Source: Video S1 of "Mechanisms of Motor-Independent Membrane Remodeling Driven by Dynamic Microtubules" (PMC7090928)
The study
The authors mix purified components (dynamic microtubules, the End Binding protein EB3, a linker protein that can attach to membranes and, in other assays, giant lipid vesicles) to test how microtubules can reshape membranes without motors. There are no cells.

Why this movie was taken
It is part of the basic description of the linker, His-GFP-MTLS, a GFP-tagged dimeric protein with an EB-binding motif in a positively charged region. Microtubules grow from stabilized seeds fixed to the glass, in porcine brain tubulin. Both panels have 15 nM His-GFP-MTLS; EB3 is 50 nM on the left and 200 nM on the right. The signal appears dark on a light background; it is presumably the GFP channel, though the caption does not say so. Vesicles are not mentioned in the caption and are probably absent. TIRF microscopy, one image every 3 s, printed clock 0 to 900 s, played at 15 fps. Scale bar 5 µm.

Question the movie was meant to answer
Where is His-GFP-MTLS found on dynamic microtubules over time, and does this differ between the two EB3 concentrations?

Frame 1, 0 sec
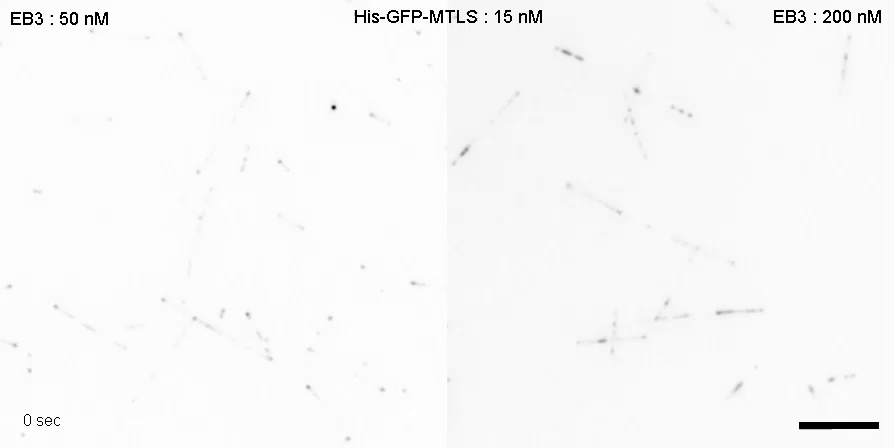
Purified tubulin adds to stabilized seeds fixed to the glass, and each growing microtubule end carries a short-lived cap of newly added, GTP-like tubulin. EB3 is known from other work to bind that cap strongly and the older GDP lattice weakly. As the cap matures, EB3's sites vanish behind the tip and reappear ahead, so it follows growth by rapid exchange, without a motor. The dimeric linker His-GFP-MTLS should dock onto EB3 through its EB-binding motif, while its positive charge may also hold it to the acidic microtubule surface. The experiment asks whether raising EB3 from 50 to 200 nM, with linker fixed at 15 nM, changes how the linker divides between tip and lattice.

Microtubules several micrometres long are already present in both conditions. At 50 nM EB3, the linker concentrates in compact spots, many at one end of a faintly decorated microtubule, as expected for growing tips. At 200 nM, it coats longer stretches of lattice, with denser segments and puncta between the ends, probably because more EB3 occupies the lattice. Those segments could be seeds, overlapping microtubules or linker clusters. One frame cannot show which ends are growing, and intensities compare across panels only if they share the same contrast scaling.

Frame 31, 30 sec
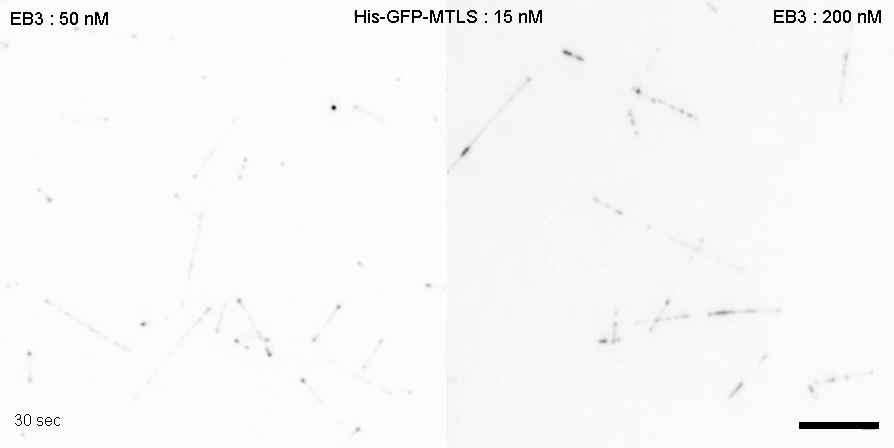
Microtubule ends in both conditions are cycling between growth and shortening, and the linker spots follow growth. Advancing ends that keep their spot move about 1 µm in these 30 s, roughly 2 µm/min, at both 50 and 200 nM EB3. Some microtubules lengthen at both ends and carry a spot on each, so the spots are not confined to one end.

At 50 nM, several ends lose their spot and then shorten or disappear, as expected if EB3 and its linker leave when the stabilizing cap is lost. At 200 nM, one end extends until about 18 s, loses its spot by 24 s, then retreats several micrometres.

Another microtubule at 200 nM loses first one arm, then the other, leaving a dense, stationary segment. Similar segments stay put while neighbouring ends grow, so some are probably stabilized seeds. Linker also remains beaded along the lattice here, perhaps as patches of EB3 or linker.

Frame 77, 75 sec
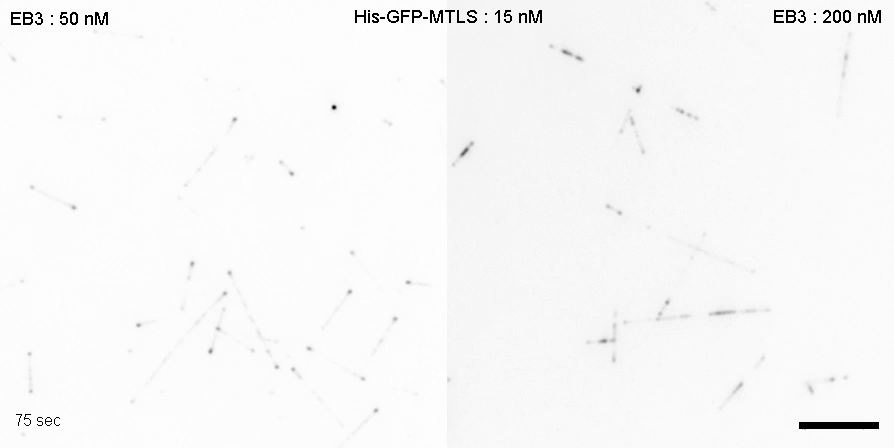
Catastrophe now dominates at several ends at 200 nM EB3, and the linker goes with the lattice it coats. One arm nearly 6 µm long barely changes until about 36 s, then shrinks to its dense segment by 60 s, at roughly 14 µm/min, against 1.3 to 2.4 µm/min for ends growing at 50 nM. A clear linker spot, well above the lattice behind it, rides this end as it retreats, so some linker stays at a shrinking end, perhaps bound directly to tubulin. Between 63 and 72 s a neighbouring arm, which had bridged the gap between two linker-dense sites, shrinks back to the site it grew from and takes its linker with it, so linker there was on the microtubule rather than the glass. The dense segments survive again, strengthening the seed interpretation.

The longest microtubule's end drops back about 1.6 µm by 42 s, then regrows. It restarts from the outer edge of a dense stretch, so this may be growth from a seed rather than a rescue on old lattice.

At 50 nM, a long microtubule disappears by about 51 s, while a compact linker spot resolves into two between 60 and 75 s, probably both ends of a seed starting to grow.

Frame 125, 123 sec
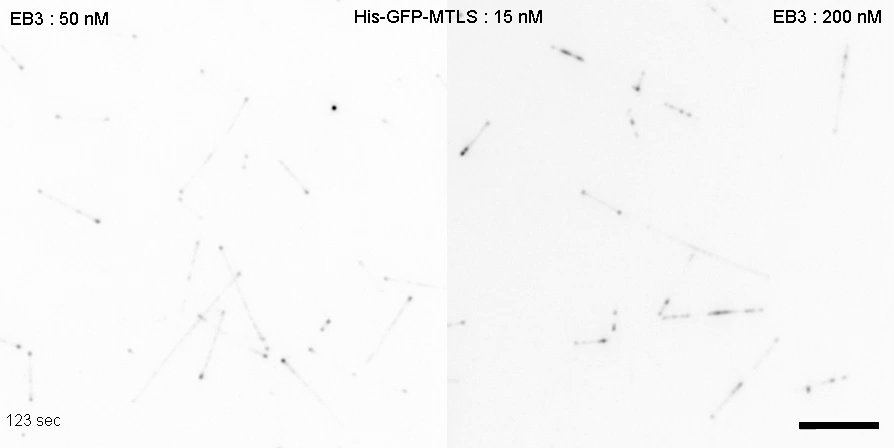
Growth, catastrophe and restart now run side by side in both conditions, and the linker is redistributed with each switch. Several linker-marked ends advance 1.4 to 1.8 µm, about 1.8 to 2.2 µm/min, at either EB3 concentration, so these few ends show no clear effect of EB3 on growth rate.

At 50 nM, one microtubule disappears between 90 and 99 s. Linker returns on the same line by 114 s and forms two spots by 123 s, probably a seed regrowing and rebuilding its EB3 sites. Another short microtubule appears by 90 s and is gone by 114 s.

At 200 nM, one arm holds its length until 117 s, then loses about 3 µm by 123 s, near 30 µm/min, and its linker vanishes with it. The longest microtubule instead loses only about 1 µm at each end between 90 and 99 s, then regrows. One of these ends falls back to the same edge of a dense stretch where it stopped at 42 s. A repeated stop at one fixed place is what the end of a stabilized seed would give, so it is probably a restart rather than a rescue favoured by linker on the lattice.

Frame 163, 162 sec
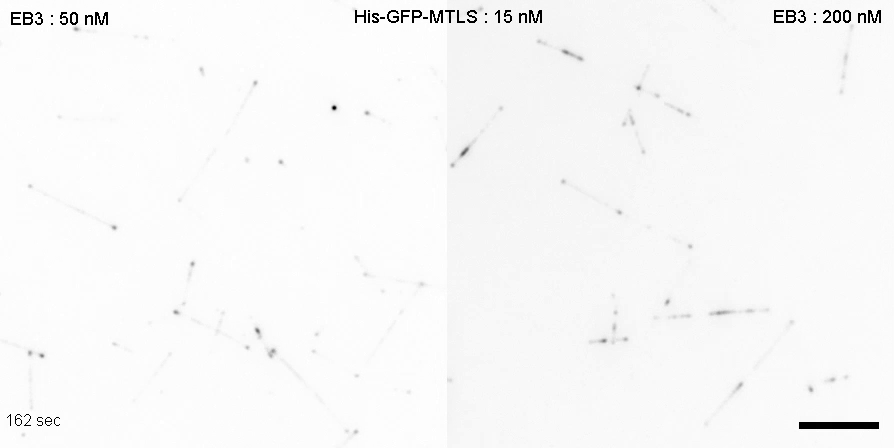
Several microtubules now lose their protective caps almost together, at both EB3 levels. At 50 nM, one about 6 µm long sheds its tip spot by 129 s and collapses to its base by 144 s, at 20 µm/min or faster. A longer neighbour keeps its spot until about 144 s, then loses roughly 7 µm by 162 s. Linker therefore tends to leave the tip as shrinkage starts. The bases regrow: the collapsed microtubule has a bright tip spot again by 162 s, and another now extends between two spots.

One persisting 50 nM microtubule grows at about 1.7 µm/min at one end and 1 µm/min at the other, with the brighter spot on the faster end. These are probably its plus and minus ends, both available to EB3 and linker.

At 200 nM, a long arm dims its tip spot by 123 s, drops about 3.5 µm by 129 s and is then rescued. A new linker spot forms at the shortened end and advances about 0.7 µm by 153 s, near 1.7 µm/min, so EB3 sites are rebuilt on old lattice. It then loses another 2.6 µm by 162 s, to where another microtubule crosses it, which leaves the strong spot there ambiguous. Its opposite end grows throughout, so the two ends switch independently.

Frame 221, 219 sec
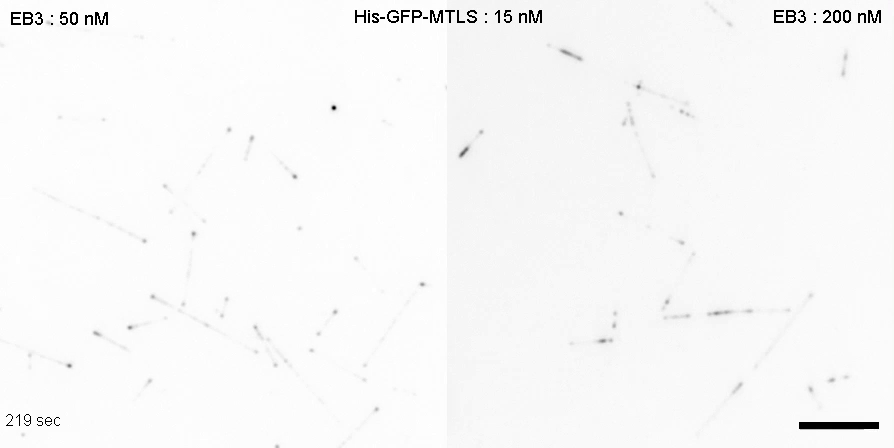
Shortening and regrowth now follow each other on the same microtubules, and the linker returns with growth. At 50 nM EB3, one long microtubule loses its tip spot by about 192 s, sheds over 4 µm by 204 s and has a spot back by 210 s. It restarts from the place where the same end had restarted at about 40 s, so this is probably renewed growth from its seed, not a rescue on old lattice. Several other seeds also restart, with linker-marked tips advancing about 2 µm/min.

At 200 nM, a microtubule with a dense segment sheds both arms between 171 and 180 s, one at about 20 µm/min, then regrows from that segment by 198 s. The longest microtubule loses an arm of nearly 5 µm between 192 and 207 s and stops at the same persistent linker spot where this end stopped by 39 s, probably the end of its seed. Its other end behaves differently: it drops back about 1.7 µm by 213 s and regrows from a new place, as a true rescue would.

Another grows at about 2 µm/min on one end and 1 µm/min on the other. Its dense segment stays put and its new lattice is only faintly decorated, so dense linker marks particular stretches, probably seeds, rather than all lattice at high EB3.

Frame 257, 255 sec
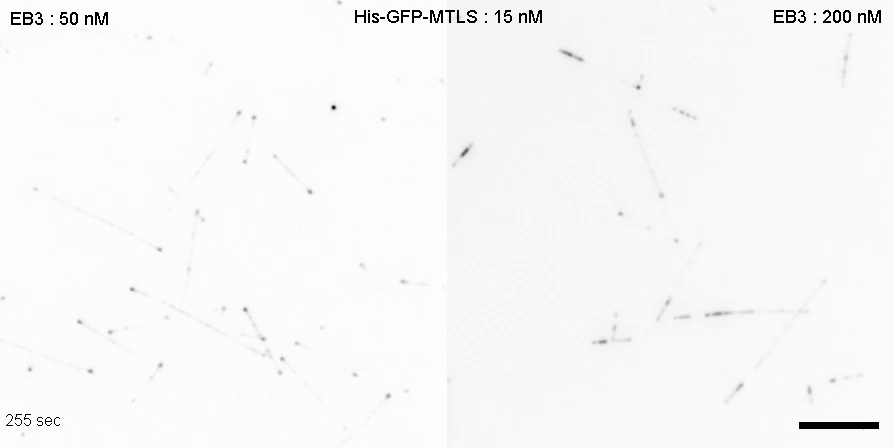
Opposite ends of the same microtubule keep switching independently, and dense linker stretches again mark where shrinkage stops. At 200 nM EB3, one microtubule sheds an arm of about 1.7 µm between 231 and 237 s (near 17 µm/min), while its other end grows at about 2 µm/min. Another loses its faint lower arm back to its dense segment by 231 s and is regrowing by 255 s, while its far tip advances throughout. These segments outlast several collapses, as stabilized seeds would, and hold more linker than the growing tips.

At 50 nM, the balance is reversed: tips are the strongest sites. On one long microtubule the brighter end grows at about 2.3 µm/min, the weaker at about 0.8, again suggesting plus and minus ends. One microtubule's end drops back nearly 2 µm between 231 and 237 s, then holds with a new linker spot, by rescue or by reaching its seed. Another dims its tip spot by 249 s and has retreated over 1 µm by 255 s.

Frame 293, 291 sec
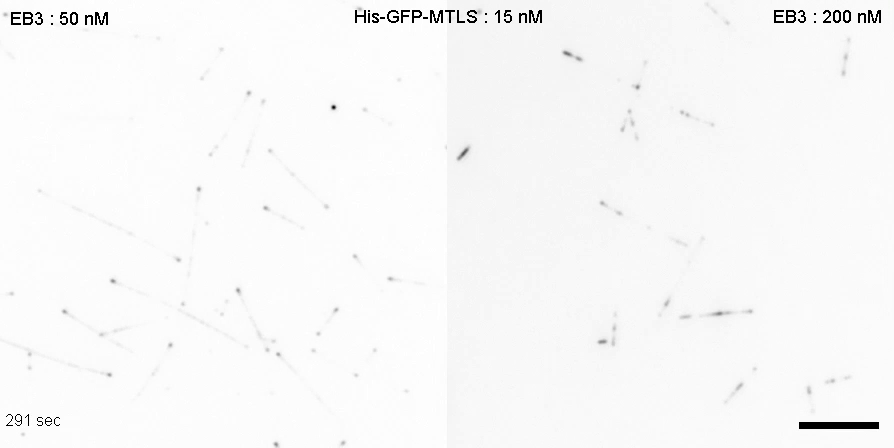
Catastrophe strikes several microtubules at 200 nM EB3, and here linker stays at shrinking ends instead of leaving. One long arm shortens by about 7 µm from 261 to 291 s and another by over 4 µm from 273 s, both near 15 µm/min, and each keeps a weak linker spot as it retreats. The GTP-like cap should be gone from these ends, so linker, with or without EB3, is probably binding old lattice and being gathered by the receding end. The longest microtubule loses about 3.5 µm, then holds for 18 s with a spot at its end.

At 50 nM, an end loses its spot by 267 s and over 3 µm of lattice by 273 s, while other marked ends grow at 2.1 to 2.4 µm/min.

Nearby, a microtubule about 2.5 µm long appears between 285 and 291 s, too fast for polymerization, so it probably swung into the thin TIRF layer. Some whole-microtubule appearances and losses noted earlier could be such movements.

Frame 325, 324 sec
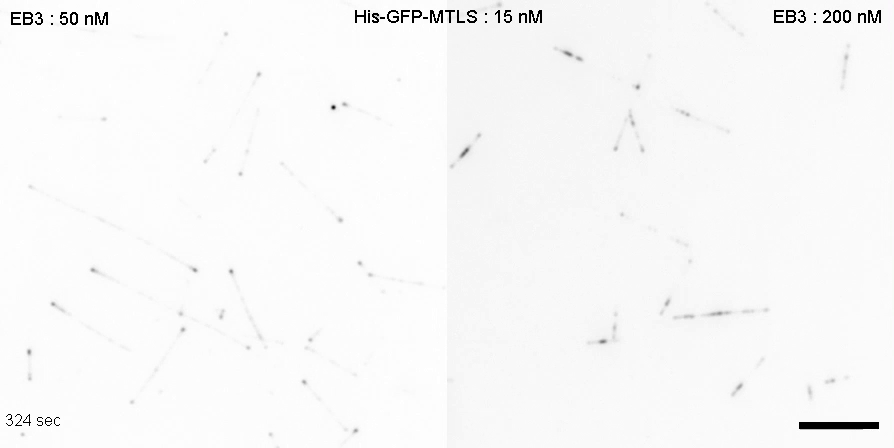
Shrinkage and growth stay tightly local, even within one microtubule. At 50 nM EB3, the upper end of a 7 µm microtubule dims by 306 s and loses about 6 µm by 324 s (near 20 µm/min), while its lower end keeps its linker spot and has advanced about 0.7 µm. Another short microtubule fades at its tip by 303 s and is gone by 324 s. One end that shrank over 2 µm stops by 318 s and regains a strong spot, so its cap has probably re-formed. Surviving tips grow at about 1.6 to 2.6 µm/min.

At 200 nM, regrowth dominates. A dense segment extends faint arms at both ends, and the longest microtubule lengthens from both ends, supporting stationary seeds with sparsely decorated new lattice.

Another end loses about 2 µm after 312 s and stops at a dense spot, the same place where it stopped by 39 and by 207 s. The spot dims at 324 s but is still there. Repeated stops at one fixed place fit the end of a seed, and the dimming shows that the amount of linker bound there can vary.

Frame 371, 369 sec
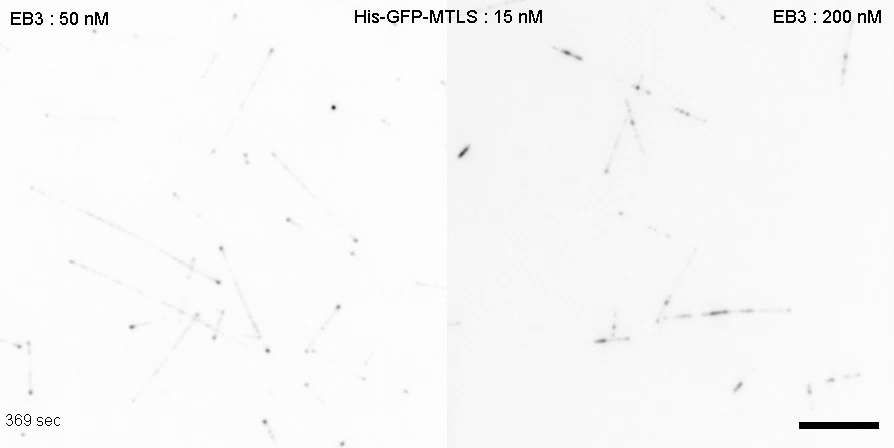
Catastrophes cluster late at 200 nM EB3, after about 35 s mostly spent growing. Between 354 and 360 s one dense segment sheds both arms. By 369 s another loses its roughly 2 µm arm, and a third microtubule loses about 2.5 µm from an end (near 16 µm/min). Both dense segments survive, as seeds should, so lattice-bound linker and EB3 do not prevent catastrophe. The near-coincidence is probably chance, because neighbouring ends keep growing at about 2 µm/min.

At 50 nM, one microtubule sheds most of its 5.5 µm after 339 s, at roughly 20 µm/min or faster. A weak linker spot remains at its retreating end at 348 s, so lingering linker is not unique to high EB3. Nearby, a short microtubule emerges with a strong spot on its faster end, advancing about 1.8 µm/min.

The longest microtubule here loses about 0.8 µm at its slower end by 339 s, pauses, then regrows, while its faster, linker-marked end keeps advancing at about 2 µm/min.

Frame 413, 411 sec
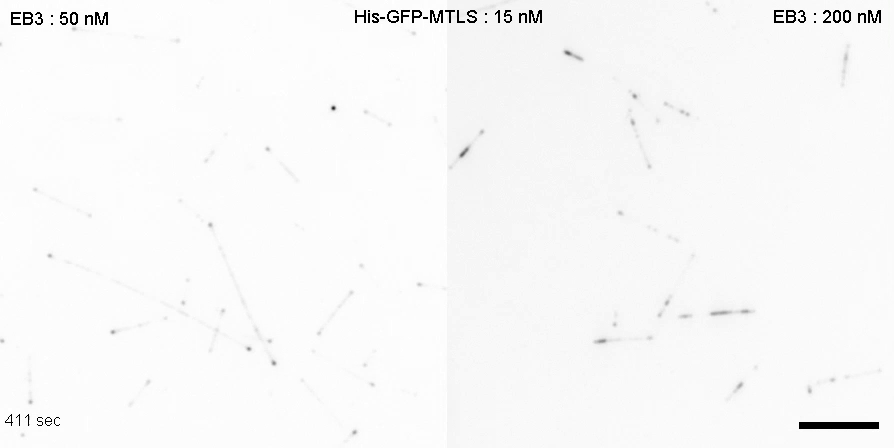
Shrinking ends run far back at either EB3 level, and some stop where the same end has stopped before. At 50 nM EB3, the roughly 13 µm microtubule dims its tip spot by 375 s, then sheds about 9 µm at a nearly steady 16 to 18 µm/min. The weak linker spot at its retreating end does not visibly slow it. A neighbour keeps a bright spot until 390 s and then loses about 5 µm by 411 s, while its opposite end regains a spot.

At 200 nM, the longest microtubule loses about 1.3 µm from one end by 384 s and about 2.8 µm from the other by 396 s. Each stops near a linker bead already present on the lattice. The second end has stopped at this same edge by 42, 96 and 270 s, so the bead probably marks the end of a seed, and linker need not cause the pause. Another arm nearly 5 µm long vanishes between 396 and 411 s.

Growth continues alongside: a bare dense segment rebuilds faint arms at both ends, and leading tips advance about 2 to 2.4 µm/min at either EB3 level.

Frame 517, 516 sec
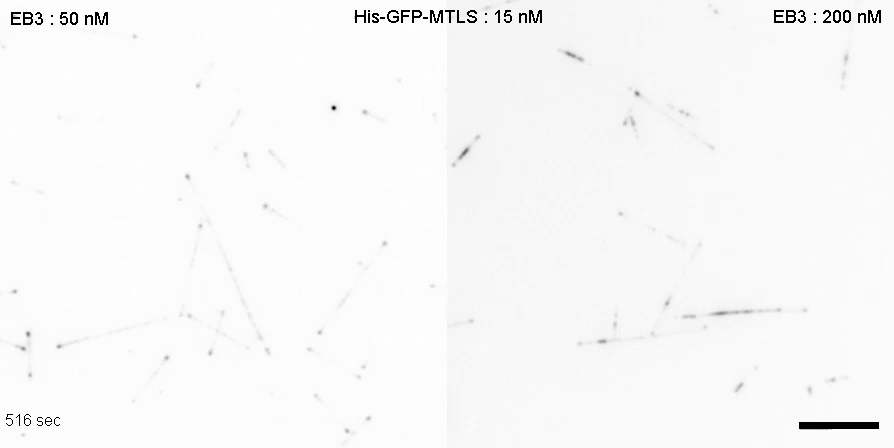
Long spells of growth now separate sharp collapses, and linker spots stay with the growing tips. At 50 nM EB3, two microtubules each extend about 3.5 µm (2 µm/min) at their brighter ends, but only 0.4 to 0.5 µm/min at their opposite ends, fitting plus and minus ends. A microtubule about 14 µm long keeps its tip spot at 426 s, then loses it and sheds roughly 10 µm by 462 s. It is then rescued: a linker spot forms at the shortened end and advances about 1.2 µm by 513 s, near 1.5 µm/min. This end first grew, at 24 s, from a point about 3 µm further back, so the cap and its EB3 sites have been rebuilt on old lattice, beyond the seed.

At 200 nM, leading tips also advance about 2 µm/min. One dense segment loses its arm between 462 and 480 s, then regrows at both ends, as a seed would.

Beaded linker here spreads outward along another microtubule, but only as far as a second linker-marked tip that has been advancing on the same line since about 470 s, well behind the leading tip. The denser stretch is therefore probably two overlapping microtubules, and the lattice between the two tips is only faintly decorated.

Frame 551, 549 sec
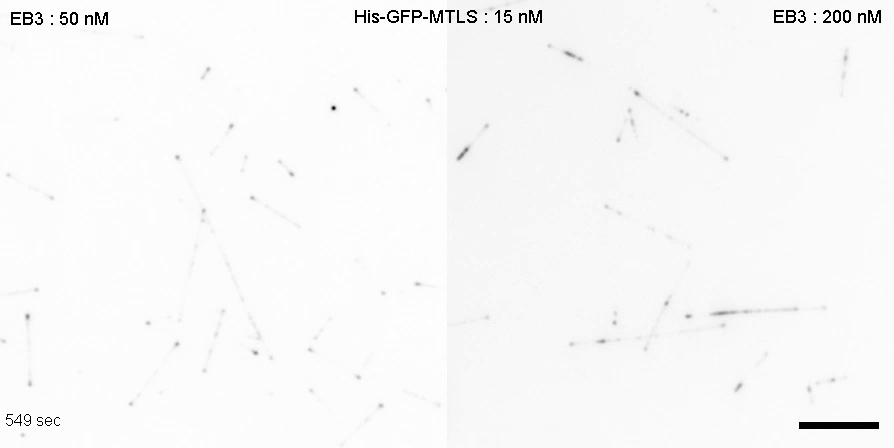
Growth dominates at 200 nM EB3, while several microtubules collapse at 50 nM, and a linker spot proves no guarantee of a stable end. At 50 nM, the end that had been regrowing since its rescue near 465 s loses over 3 µm between 516 and 528 s (near 16 µm/min), still carrying a clear spot at 522 s. Its opposite end keeps a strong spot, so again only one end has switched.

A microtubule about 7 µm long instead loses its bright tip spot between 522 and 528 s and collapses by about 540 s, near 24 µm/min. A strong spot returns near its base by 549 s, probably where a seed is rebuilding EB3 sites. Another loses about 6 µm after 531 s.

At 200 nM, leading tips advance about 2 µm/min, as do many surviving tips at 50 nM. On the longest line, both the leading tip and the second tip behind it advance, as two overlapping microtubules would, and the denser beads stay behind the second. One dense segment loses a short arm early while its other end grows.

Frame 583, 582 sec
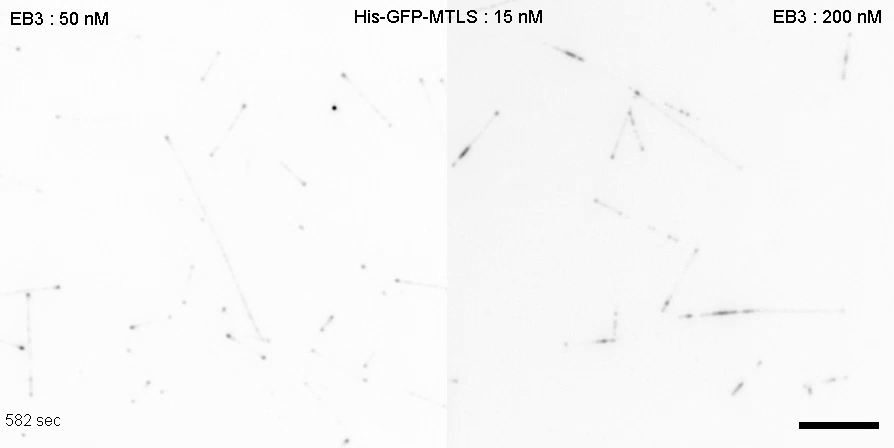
Several 50 nM EB3 microtubules collapse almost together while neighbours keep growing, so these losses need no global change. Between about 555 and 570 s, four of roughly 3.5 to 5 µm lose most or all of their lattice, and linker returns on one old line by 570 s, forming two spots by 582 s, as a regrowing seed would. Another dims at its upper end by 564 s, then drops back to a short remnant with a spot on each end. The longest tip grows at about 2.5 µm/min.

At 200 nM, one arm loses over 6 µm between 564 and 582 s (near 22 µm/min), stopping at its dense segment. Another sheds about 3 µm from its lower end while its upper end grows.

On the beaded line, the inner of the two tips retreats after 564 s and the outer beads vanish with it, while the leading tip advances at about 2 µm/min. One of two overlapping microtubules has therefore shrunk and left the other, with its fainter lattice, behind.

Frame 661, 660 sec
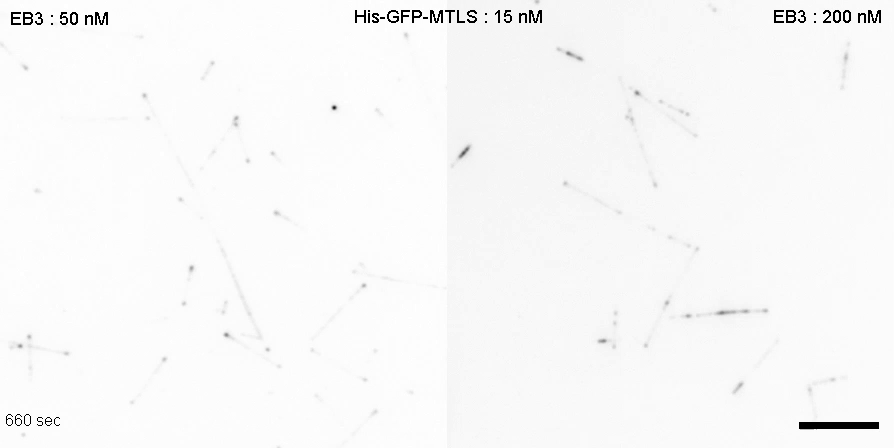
Catastrophe ends a spell of growth at both EB3 levels, and overlap can make a passing collapse look like a pause. At 200 nM EB3, the longest microtubule grows until about 618 s, then loses roughly 6 µm by 654 s, near 12 µm/min. Its outer end then seems to stop, with a strengthening spot. A second linker-marked tip has, however, been growing outward along the same line since about 639 s, and the retreating end meets it. The denser lattice behind that tip thins back toward the seed by 660 s, so the collapse probably runs on along the overlap. A diagonal neighbour loses over 5 µm after 633 s while keeping a weak spot, and another dense segment sheds its 4.5 µm arm.

At 50 nM, two linker-tipped microtubules collapse between 633 and 648 s, one losing about 4 µm. A vertical one, mostly lost by 606 s, restarts by 633 s, probably from its seed. Surviving tips advance about 2.3 µm/min.

At 660 s a gap interrupts the longest 50 nM microtubule. Part may have left the TIRF layer, or it may have broken; a break should expose new shrinking ends.

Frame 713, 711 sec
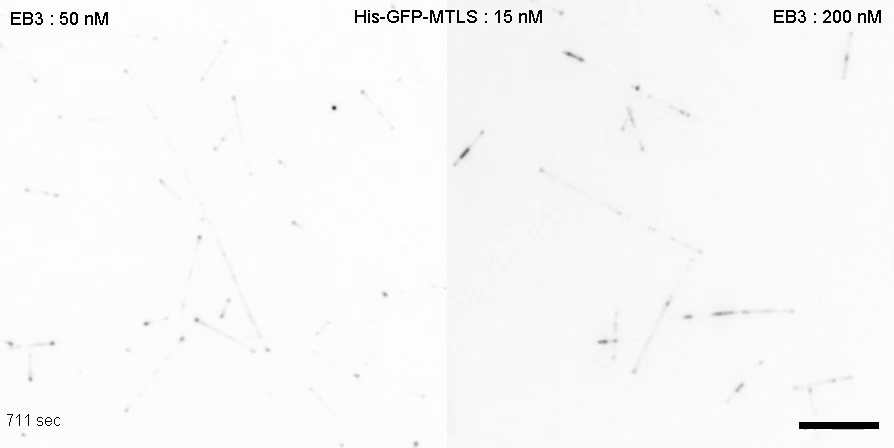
The gap in the longest 50 nM EB3 microtubule has closed, so I should drop the breakage option. Its lattice is continuous by 666 s, with no new shrinking ends, and its upper tip grows at about 2.3 µm/min, so the middle had probably lifted out of the TIRF layer.

Seed-like cycles fill both panels. At 50 nM, a horizontal microtubule sheds roughly 3 µm by 675 s, then regrows with a strengthening tip spot. Below a steadily growing neighbour, a short two-spotted microtubule loses one arm by 696 s and restarts by 711 s.

At 200 nM, two dense segments rebuild arms, one at about 2 µm/min. Another microtubule loses about 3 µm between 675 and 684 s (near 19 µm/min), then regrows slightly. The longest microtubule extends at 2 µm/min from its free end; its other end barely moves, but lies at a crossing.

The densely beaded microtubule loses lattice on one side by 684 s, leaving a separate linker-rich remnant, probably another seed, while its opposite tip advances.

